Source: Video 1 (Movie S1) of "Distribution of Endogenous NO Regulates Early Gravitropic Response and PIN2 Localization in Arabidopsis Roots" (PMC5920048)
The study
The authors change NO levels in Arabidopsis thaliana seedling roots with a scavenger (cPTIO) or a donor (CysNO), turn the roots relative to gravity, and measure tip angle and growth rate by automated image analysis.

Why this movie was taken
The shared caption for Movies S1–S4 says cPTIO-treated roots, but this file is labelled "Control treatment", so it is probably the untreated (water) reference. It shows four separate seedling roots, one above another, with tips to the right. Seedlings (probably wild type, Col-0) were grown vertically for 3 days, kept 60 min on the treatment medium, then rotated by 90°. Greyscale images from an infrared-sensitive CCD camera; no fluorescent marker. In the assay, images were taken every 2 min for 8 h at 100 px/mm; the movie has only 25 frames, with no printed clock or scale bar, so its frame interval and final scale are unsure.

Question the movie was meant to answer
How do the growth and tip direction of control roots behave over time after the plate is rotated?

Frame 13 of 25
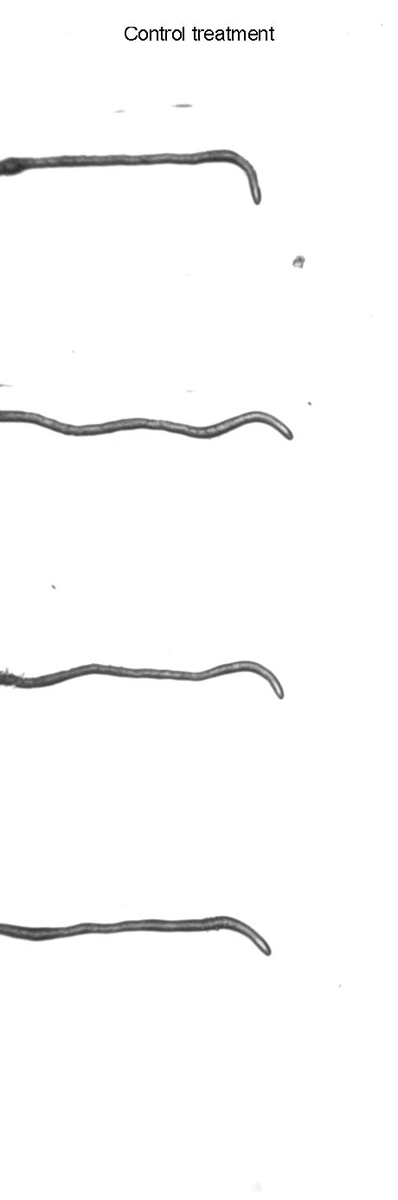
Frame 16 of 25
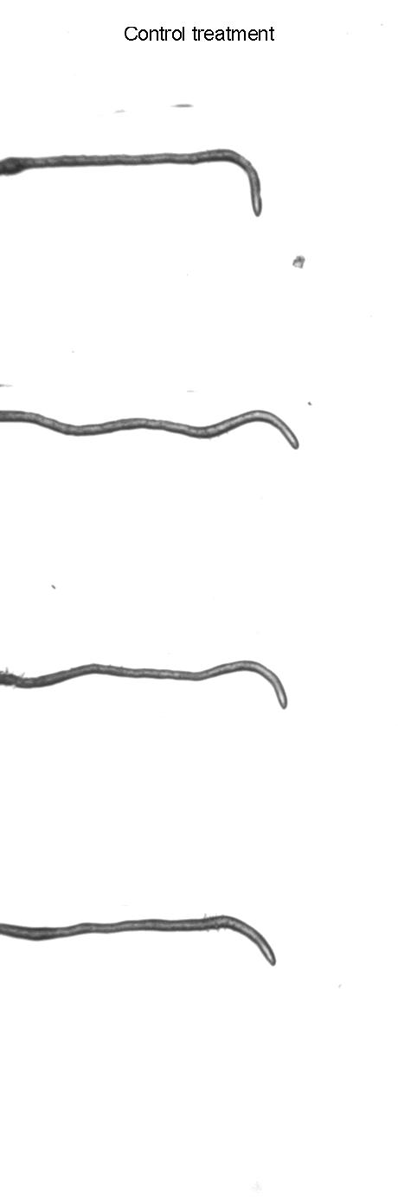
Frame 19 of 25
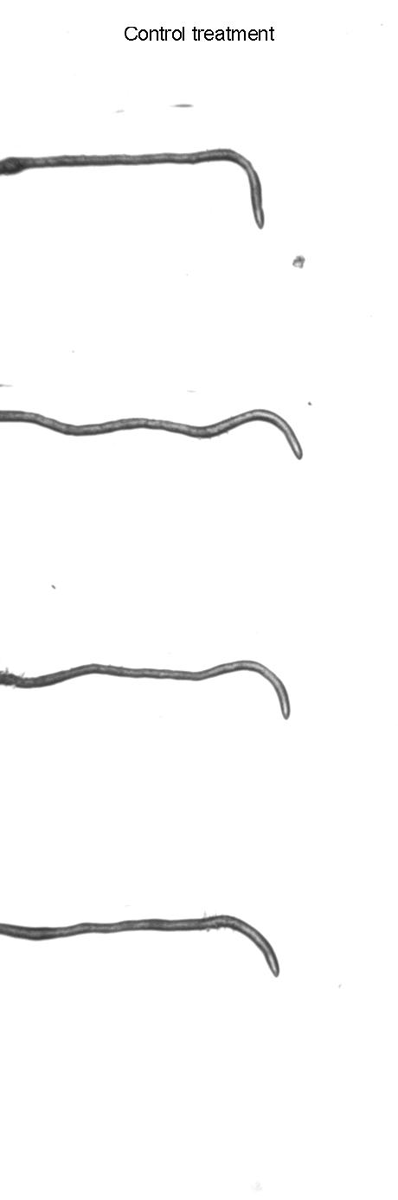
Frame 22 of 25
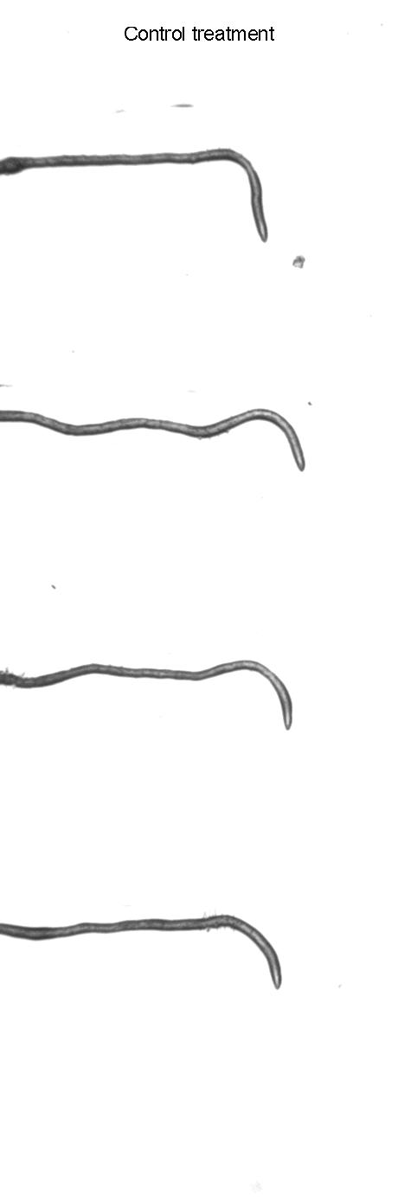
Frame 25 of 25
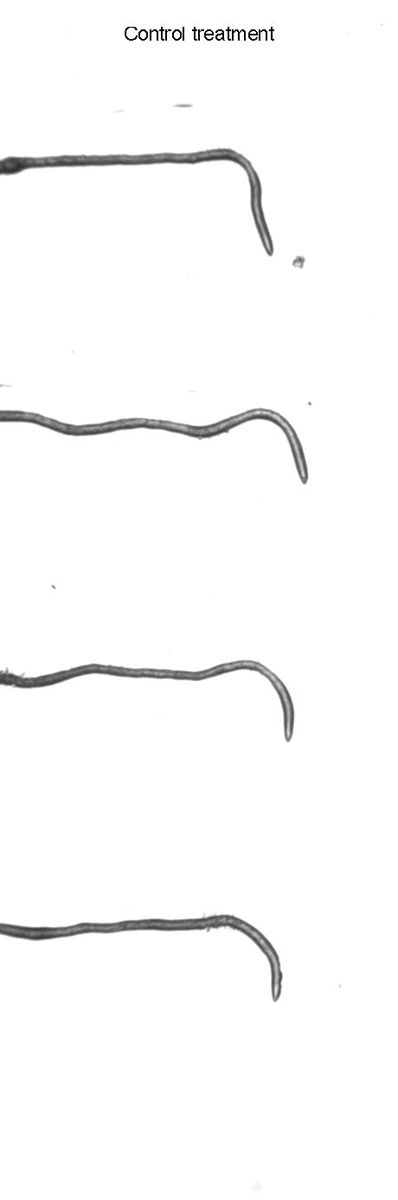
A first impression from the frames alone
Root nearly reaches vertical, then bends back and holds a growing offset. Seen: the first root's apex peaks at about 85° below horizontal near frame 16. It then becomes shallower in every later sampled frame, reaching about 72° by frame 25, and leaves a distinct reverse curve below the shoulder. The tip does not visibly pass vertical, and elongation does not slow. Established: a simple angle-graded gravity response should reduce the remaining error, not enlarge it. Inference: the original lower flank now outgrows the upper one. Possible causes are an over-shooting release from auxin inhibition on that flank, circumnutation, root waving or skewing on the agar, or autotropic counter-bending. The tightest and fastest bender is the one that reverses, which fits a rebound after strong bending, but it is only one root.

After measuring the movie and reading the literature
One control root swings back after bending
After bending almost straight down, one of four untreated roots veered back by about ten degrees over roughly the last three hours; the swing is real but its cause is untested, and peak-then-return turns of this kind are already known and appear in two of the paper's own control traces.

What cannot be tested comes first. There is one such control root, no unrotated plate and no marker of auxin or flank growth, so the cause stays open. One test that I ran went against my preferred reading: this root grew almost straight before rotation, with a heading change of at most 9.5° over 40 px, against 20° in its later reverse bend.

The observation itself holds for 1 of 4 control roots. The top root reaches about 83° below horizontal at frames 16-17 and returns to about 73° by frames 24-25, with noise near 0.7°. Four fitting windows agree, and the speck and root base barely move. The last two frames are flat, so the offset is not shown to keep growing. Elongation does not slow.

The midline shows where it happens. The finished bend keeps its tangent at 85-89° while the opposite curve builds in newly grown tissue. This excludes straightening of the old bend. That the former lower flank now outgrows the upper one is geometry, not a cell measurement.

Is it unusual? A bend of this size is common here: 6 of 16 roots, including 2 of 4 controls, carried one within 120 px of the tip at frame 1. Root 1 ends near the control mean at 8 h, 75.4°, and 12-h controls level near 79°. In the paper's Figure S2, 2 separable control traces peak and fall, by roughly 12° and 6-7°; the smaller one reverses well before vertical. The passages read do not discuss this. On the other side, two of the four control roots reach 90-91° and are still steepening, so a sub-vertical end is not the rule for each root.

Does strong bending cause the rebound? The fastest of four controls is the one that reverses, which fits. In the cPTIO movies a fast bender drops only 1.6°, while a slow one reverses by 21°. Those roots are treated, so this weakens the idea without excluding it. No tip contact with the speck occurs.

The kind is known. The nearest paper maps overshoot and speaks of swinging the tip back after peaking; a model treats the Arabidopsis root turn as a damped oscillator; maize controls stop near 80°. Little is left as new: a single return short of vertical.

I judge ordinary heading variation about 50% likely and a bend-linked rebound about 30%. The 2-min series of many controls would separate them.

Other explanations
1. Rebound caused by strong prior bending (auxin release, curvature sensing): 30%. For: the fastest of 4 control benders is the one that reverses, directly after the bend, and it was straight beforehand. Against: n=1; movie 4 root 2 bends at 6.9°/frame and drops only 1.6°; movie 4 root 3 reverses 21° with a maximum rate of 1.4°/frame, so strong bending is not required, at least under cPTIO.
2. Uneven agar, friction or liquid film: 10%. Not testable here; overlaps with waving.
3. Debris speck attracts or blocks the tip: 4%. For: the tip heads towards it. Against: at least 29 px gap from speck centre throughout.
4. Straightening of the existing bend: 3%. Against: bend tangent stays at 85-89°.
5. Drift or measurement artefact: 3%. Against: speck, base and four windows.

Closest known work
Nearest: PMC9546580 (passages opened), which shares author E. P. Spalding and the assay style (90°, every 2 min, 8 h). It maps overshoot (peak minus final angle) in maize, with a locus that 'may play a role in swinging the root tip back after peaking', and shows overshoot in Arabidopsis fama mutants. Same: peak then return. Differs: genotype means, not one wild-type root that turns back before visibly crossing vertical.
PMC10773994 (opened): Arabidopsis roots modelled as a damped oscillator with curvature sensing; oscillation is about gravity.
PMC7010715 (opened): maize controls hold about 80°; treated roots overshoot, and eBL roots over-correct to about 60°.
PMC8153425 (opened): circumnutation model; cites a study (not opened) in which the youngest Arabidopsis seedlings overshoot and begin circumnutation.
PMC9187721 (opened): waving on agar, mechanical model.
PMC6288823 (opened): tomato swing rates, no match in passages read.
PMC3813838: not available.
Left as new: only a return that starts short of vertical, n=1, and a trace of that sort is already plotted in the source's Fig S2.

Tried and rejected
Drift, repeated frames, fit artefact: rejected. Unbending of the shoulder: rejected. Slowing growth: rejected, tip steps rise. Contact with debris: rejected, gap at least 29 px. My first wave measure, which gave root 1 a 35.8° swing, included the base; replaced by a 15-120 px window that gives root 1 only 9.5° and goes against waving for this root. Bend-speed link: holds within the 4 controls, not in movie 4. Fixed-period oscillation and unrotated roots: not testable. Searches on auxin reversal and post-peak swing gave no direct match in the listed openings.

